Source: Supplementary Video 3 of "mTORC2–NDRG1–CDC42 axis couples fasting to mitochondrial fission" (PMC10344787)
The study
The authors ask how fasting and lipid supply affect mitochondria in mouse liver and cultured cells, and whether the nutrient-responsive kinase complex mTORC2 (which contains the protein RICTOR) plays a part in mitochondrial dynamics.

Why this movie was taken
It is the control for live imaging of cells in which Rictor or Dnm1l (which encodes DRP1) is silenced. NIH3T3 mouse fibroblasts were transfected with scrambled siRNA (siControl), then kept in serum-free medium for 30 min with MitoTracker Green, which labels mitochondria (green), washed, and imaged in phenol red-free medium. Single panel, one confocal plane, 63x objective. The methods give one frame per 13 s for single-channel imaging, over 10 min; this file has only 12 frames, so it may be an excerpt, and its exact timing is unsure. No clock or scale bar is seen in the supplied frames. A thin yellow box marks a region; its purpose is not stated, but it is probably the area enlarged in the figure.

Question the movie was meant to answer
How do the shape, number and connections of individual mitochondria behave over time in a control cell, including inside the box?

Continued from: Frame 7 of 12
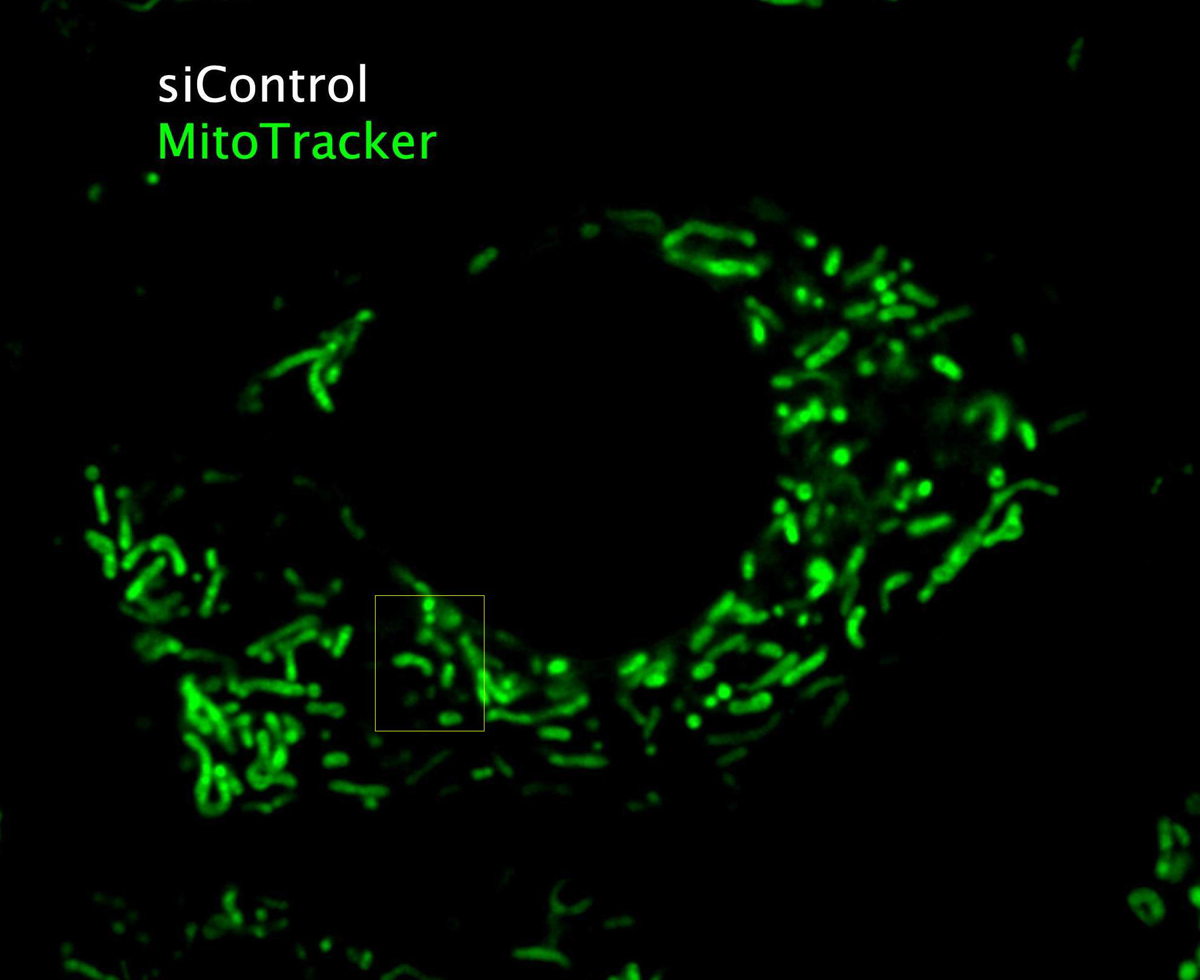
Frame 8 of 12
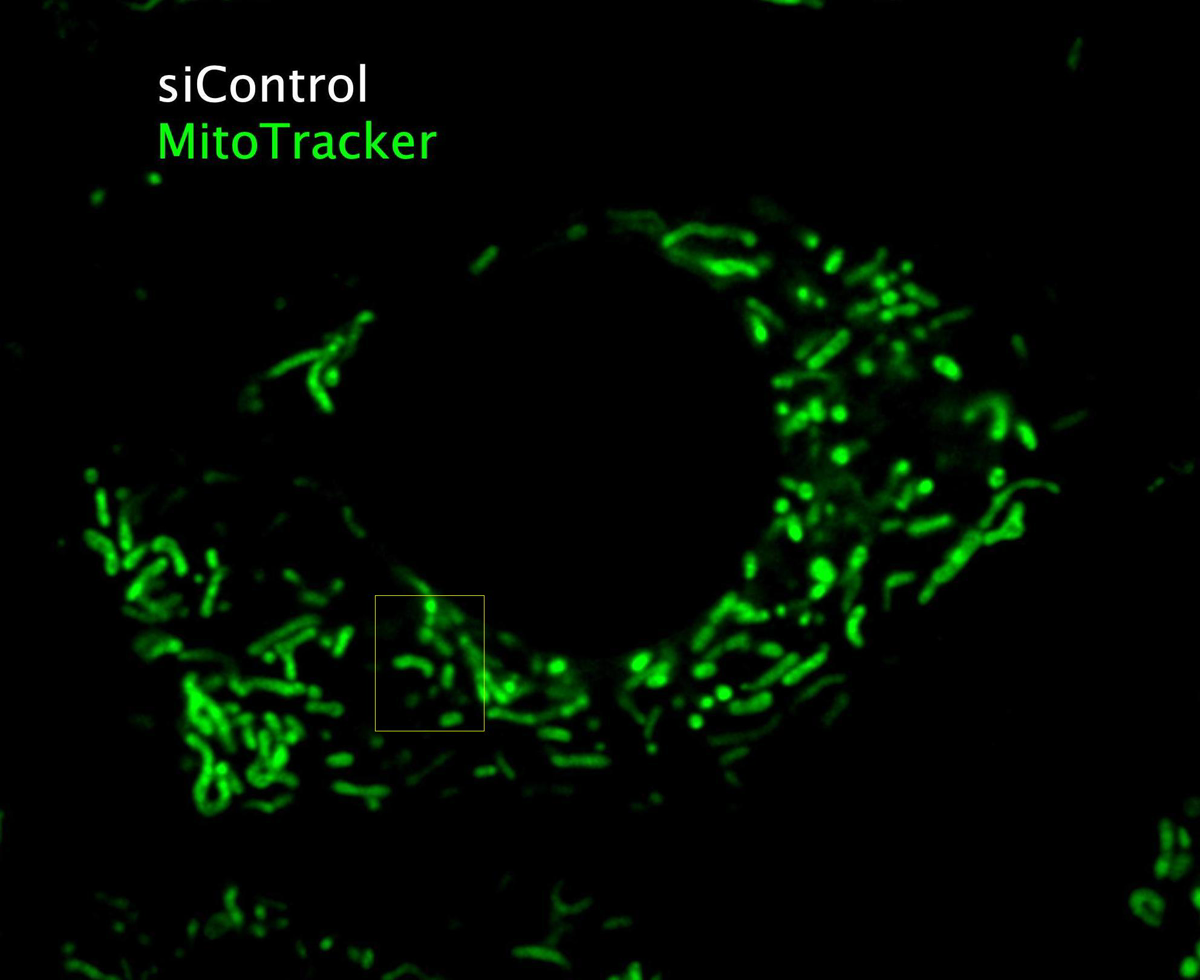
The control cell again remodels only a few contacts while most mitochondria stay anchored. In the box, both gaps hold for a third frame. The curved mitochondrion's two pieces are now separated by near-background signal, which makes it the strongest division candidate. The long mitochondrion's gap is no brighter than before, but its upper piece has dimmed and spread into haze, as expected if that end is leaving the focal plane; its division is therefore less certain than that of its neighbour. The short curved rod is unchanged.

Above the curved mitochondrion, the small bead that had stood apart in the chain is now linked by signal both to the segment above and to the rounded piece below. This could be fusion or close docking, but the bead itself has dimmed, so blur from a shift in depth may be filling the spaces.

On the crowded side, the angled rod at the lower nuclear edge remains joined to its shorter neighbour, a contact now held for several frames, while the beads beyond its bulge remain distinct. The bright comma-shaped mitochondrion keeps its round body and lobe without separating, so its notch is a stable shape rather than a division under way.

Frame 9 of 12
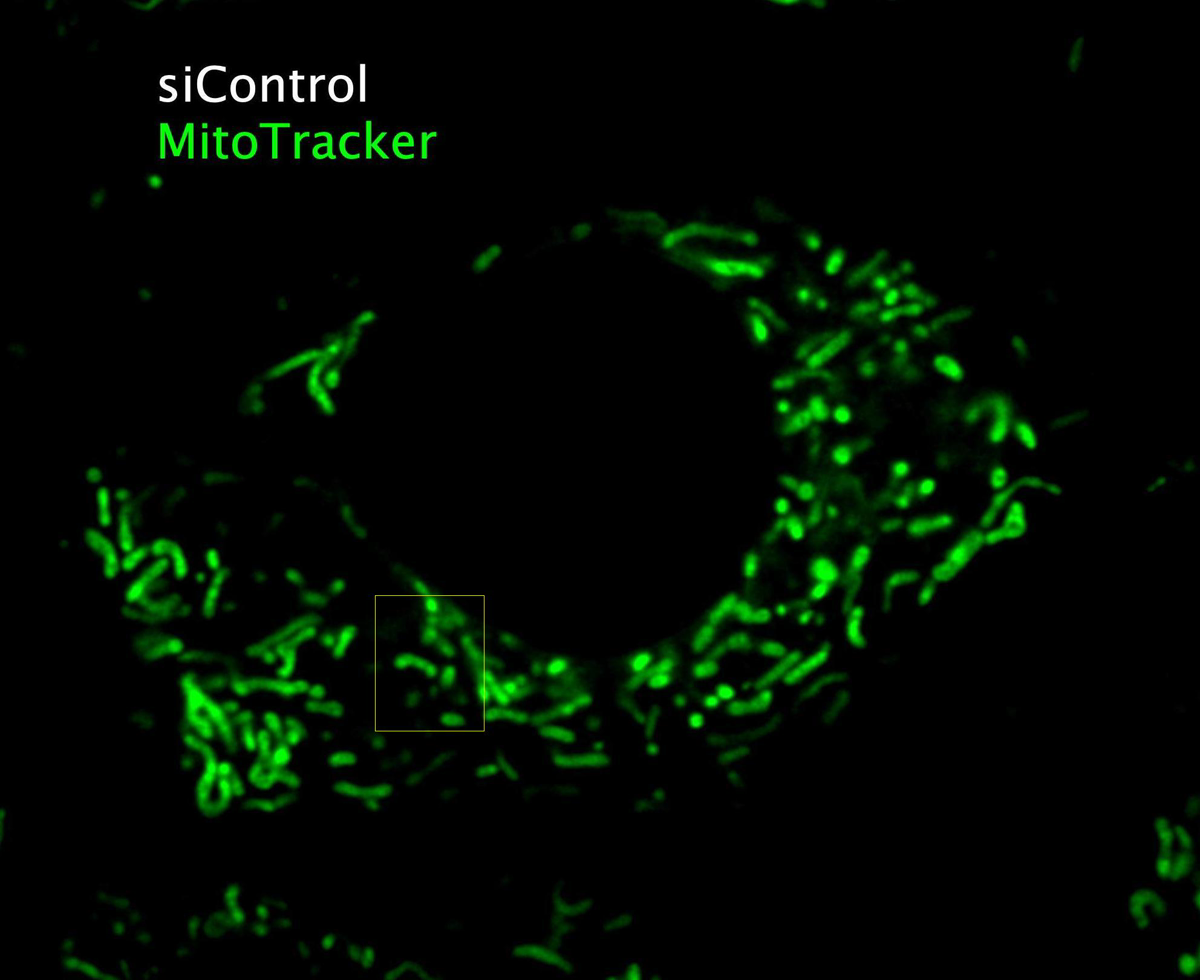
The control cell keeps the curved mitochondrion in the box as two separate pieces, with signal between them close to background for another frame, so fission there gains further support. The short lower piece now lies close to the end of the curved rod beside it, which has straightened toward it; the two are near neighbours but not joined. The long mitochondrion's gap persists beside its blurred upper piece and stays unresolved.

On the outer side of the crowded region, the neck between a long, thick rod and its narrow tip has thinned compared with the last frame, but a bridge remains and the neck was about as thin when the sequence began. DRP1 and ER contacts may hold a constriction here without completing it, so I read this as a fluctuating neck rather than a division.

The comma-shaped mitochondrion keeps its notch without separating, and the end-to-end join at the nuclear edge still looks continuous, though narrow.

In the adjacent cell, the ring is again an open hook, so I withdraw the suggestion that its ends fused; touching or tilting fits better.

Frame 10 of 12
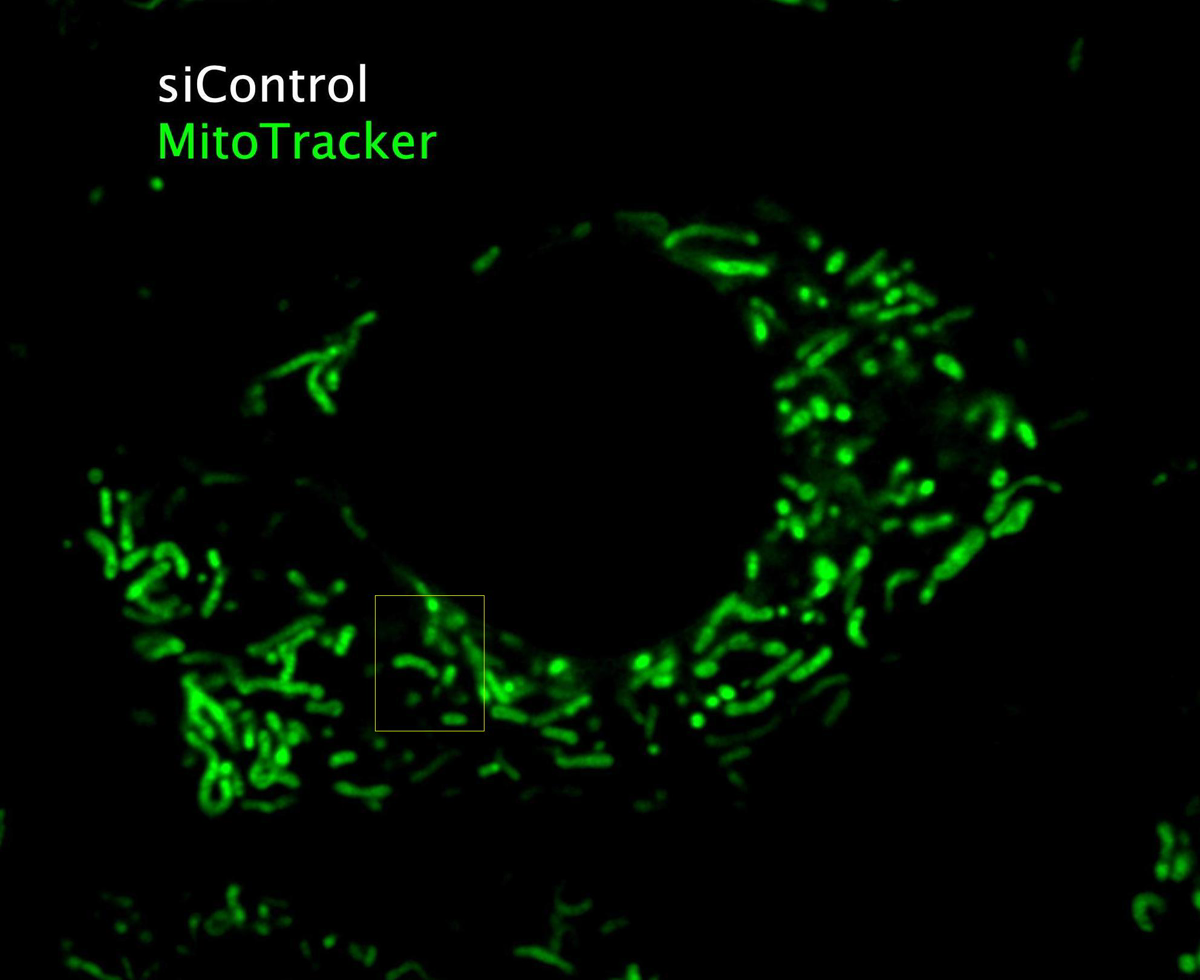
The control cell is bringing mitochondria into new contact while its best division candidate holds. On the less crowded side of the nucleus, the stem of a branched mitochondrion, which had stopped just short of the rod beneath it a frame ago, now touches that rod. Such docking is the first step toward fusion, where mitofusins tether outer membranes before they merge, but overlap in depth would look the same.

On the outer side of the crowded region, the thick rod and its small tip are linked by a broader neck again, which supports a constriction that fluctuates without scission. Beside that rod's other end, a folded mitochondrion has become a compact oval, probably by curling or tilting, and a dark space now separates the two.

In the box, the curved mitochondrion's pieces stay apart, the long mitochondrion's gap persists, and the short curved rod keeps its joined outline. The comma-shaped mitochondrion and the nuclear-edge join are also unchanged.

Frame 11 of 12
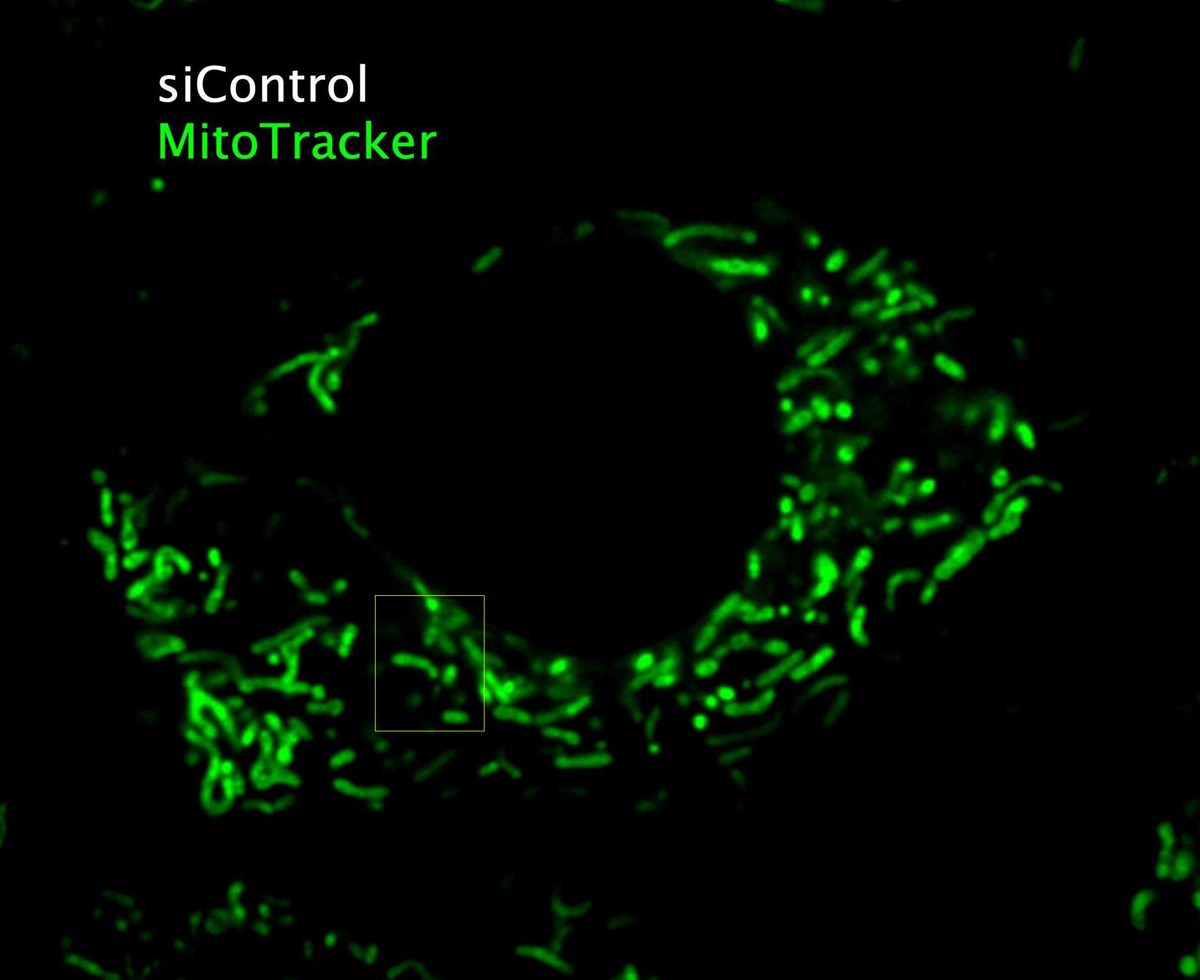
The control cell makes its closest contacts yet on the less crowded side of the nucleus. The stem of the branched mitochondrion now runs into the rod beneath it without a visible gap. Farther out, a hooked mitochondrion has curled so that its inner end meets the rod below it in one bright spot. Either contact could become fusion, with mitofusins tethering the outer membranes, but the dye cannot show whether the matrices mix, and two overlapping tubules would also look brighter where they cross.

On the crowded side, the compact oval again looks folded and nearly touches the thick rod, so its separation was temporary and fits curling or tilting better than division. The rod and its shorter neighbour at the nuclear edge stay joined.

In the box, the curved mitochondrion's two pieces remain clearly apart, and the lower one sits close to the end of the curved rod without joining it. The rod keeps its single outline, with at most a slight bead at its end.

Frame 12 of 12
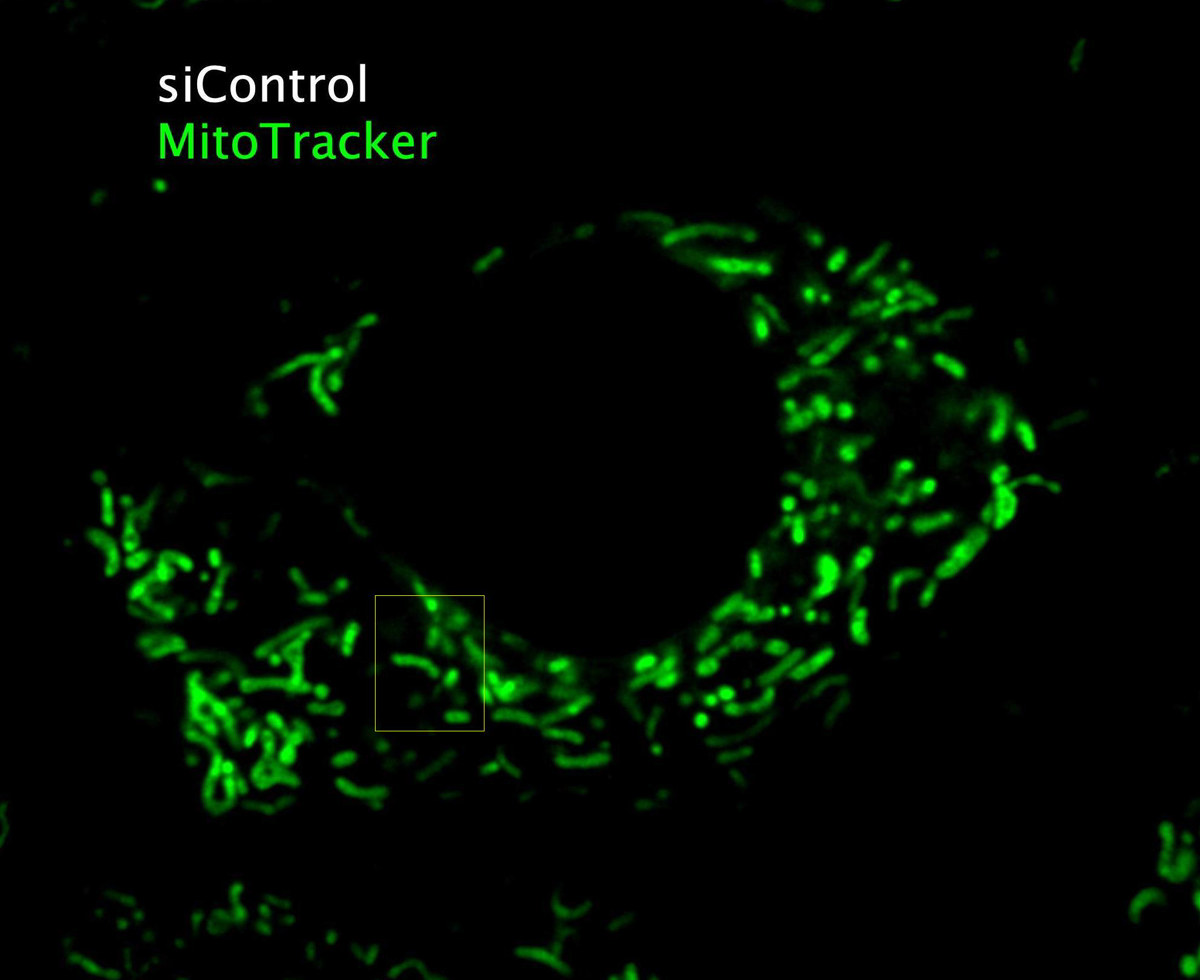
The control cell ends the sequence with contacts still forming and loosening among mostly anchored mitochondria. In the box, the short piece that separated from the curved mitochondrion has now shifted and turned away from its former partner, by part of a mitochondrion's width. Independent movement after a gap that has persisted since it opened is what a completed fission should show, although one focal plane cannot exclude a link above or below. The long mitochondrion's gap also persists, but its blurred upper piece leaves its division unproven. The short curved rod keeps its joined outline.

At the lower nuclear edge, the angled rod is again set apart from its shorter neighbour by a dim notch, so their join, which lasted several frames, was more likely docking or overlap than stable fusion; fusion followed by re-division is also possible, since mouse embryonic fibroblasts can show such pairs within a minute [PMC3359327]. At the outer side of the crowded region, the folded mitochondrion has compacted, left the thick rod, and now meets the round one above it.

The thick rod's tip stays attached by a thin neck and the comma's notch has nearly filled, so neither constriction finished as fission. On the less crowded side, the stem and the hook remain in contact with the rods beneath them.

This baseline is therefore a short population with frequent encounters and constrictions. The movie alone cannot give fission or fusion rates, or show what RICTOR or DRP1 contributes.

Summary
The control fibroblast keeps a population of short mitochondria in place while remodelling their ends, necks and contacts. DRP1-driven fission and mitofusin/OPA1-driven fusion are known to set this balance, and microtubule motors bring ends together. Consecutive frames are about 13 s apart if the methods interval applies (frame 12 at about 2.4 min), but longer if these 12 frames span 10 min.

In the box, a rod meets a neighbouring dot by frame 2 and keeps a joined outline to the end. A curved mitochondrion thins in its middle in frames 4 and 5, is almost two pieces in frame 6, and is separated by near-background signal from frame 8 onward; by frame 12 the lower piece has shifted and turned away. The long mitochondrion beside it opens a gap at its upper bend in frame 6. That gap also lasts to the end, but the upper piece blurs as if leaving focus.

Elsewhere, many changes reverse or fluctuate: a thick rod's tip keeps a neck that thins and widens without parting, and a nuclear-edge join that forms by frame 5 is lost in frame 12. On the less crowded side, a stem and a hook each come into contact with a rod (frames 10 and 11) and stay there. The population neither collapses into dots nor builds a network.

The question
Partly answered. Individual control mitochondria mostly keep their shape and place, while a few bend, touch, constrict or separate. A rough count of separate outlines shows no consistent trend, about 155 to 175 per frame at a middle threshold. In the box, the best fusion candidate is the rod and dot, and the best fission candidate is the curved mitochondrion, because it narrowed progressively, stayed apart and then moved independently. Neither is proven, because one focal plane cannot exclude movement in depth and a matrix dye cannot show matrix mixing. In the companion movies, the Rictor- and Dnm1l-silenced cells keep visibly longer tubules, which fits a role for both in fission, but that is one cell each; rates need counting across many cells.

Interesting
First, a hairpin-shaped mitochondrion at the upper nuclear edge has a clear bend in frame 1 that dims until it looks like two parallel rods by frame 12. Strong bending might favour division, or the bend may have left focus. Confidence in fission is low; z-stacks with labelled DRP1 and ER would test it.

Second, a mitochondrion in an adjacent cell goes from hook to ring (frame 7) and back to an open arc (frames 9 and 12). It probably curls or tilts reversibly without its ends fusing. I am fairly sure of the shape change, unsure of its cause; volumetric imaging and photoactivated matrix GFP would separate these.

Third, dots crowd one side of the nucleus while longer, branched forms persist opposite, from frame 1 to 12. Fission, energy state or cell thickness might differ locally. The pattern is clear, though some dots may be tubules seen end-on. Three-dimensional length measurements, DRP1 mapping and a membrane-potential dye, with and without serum, would test this.

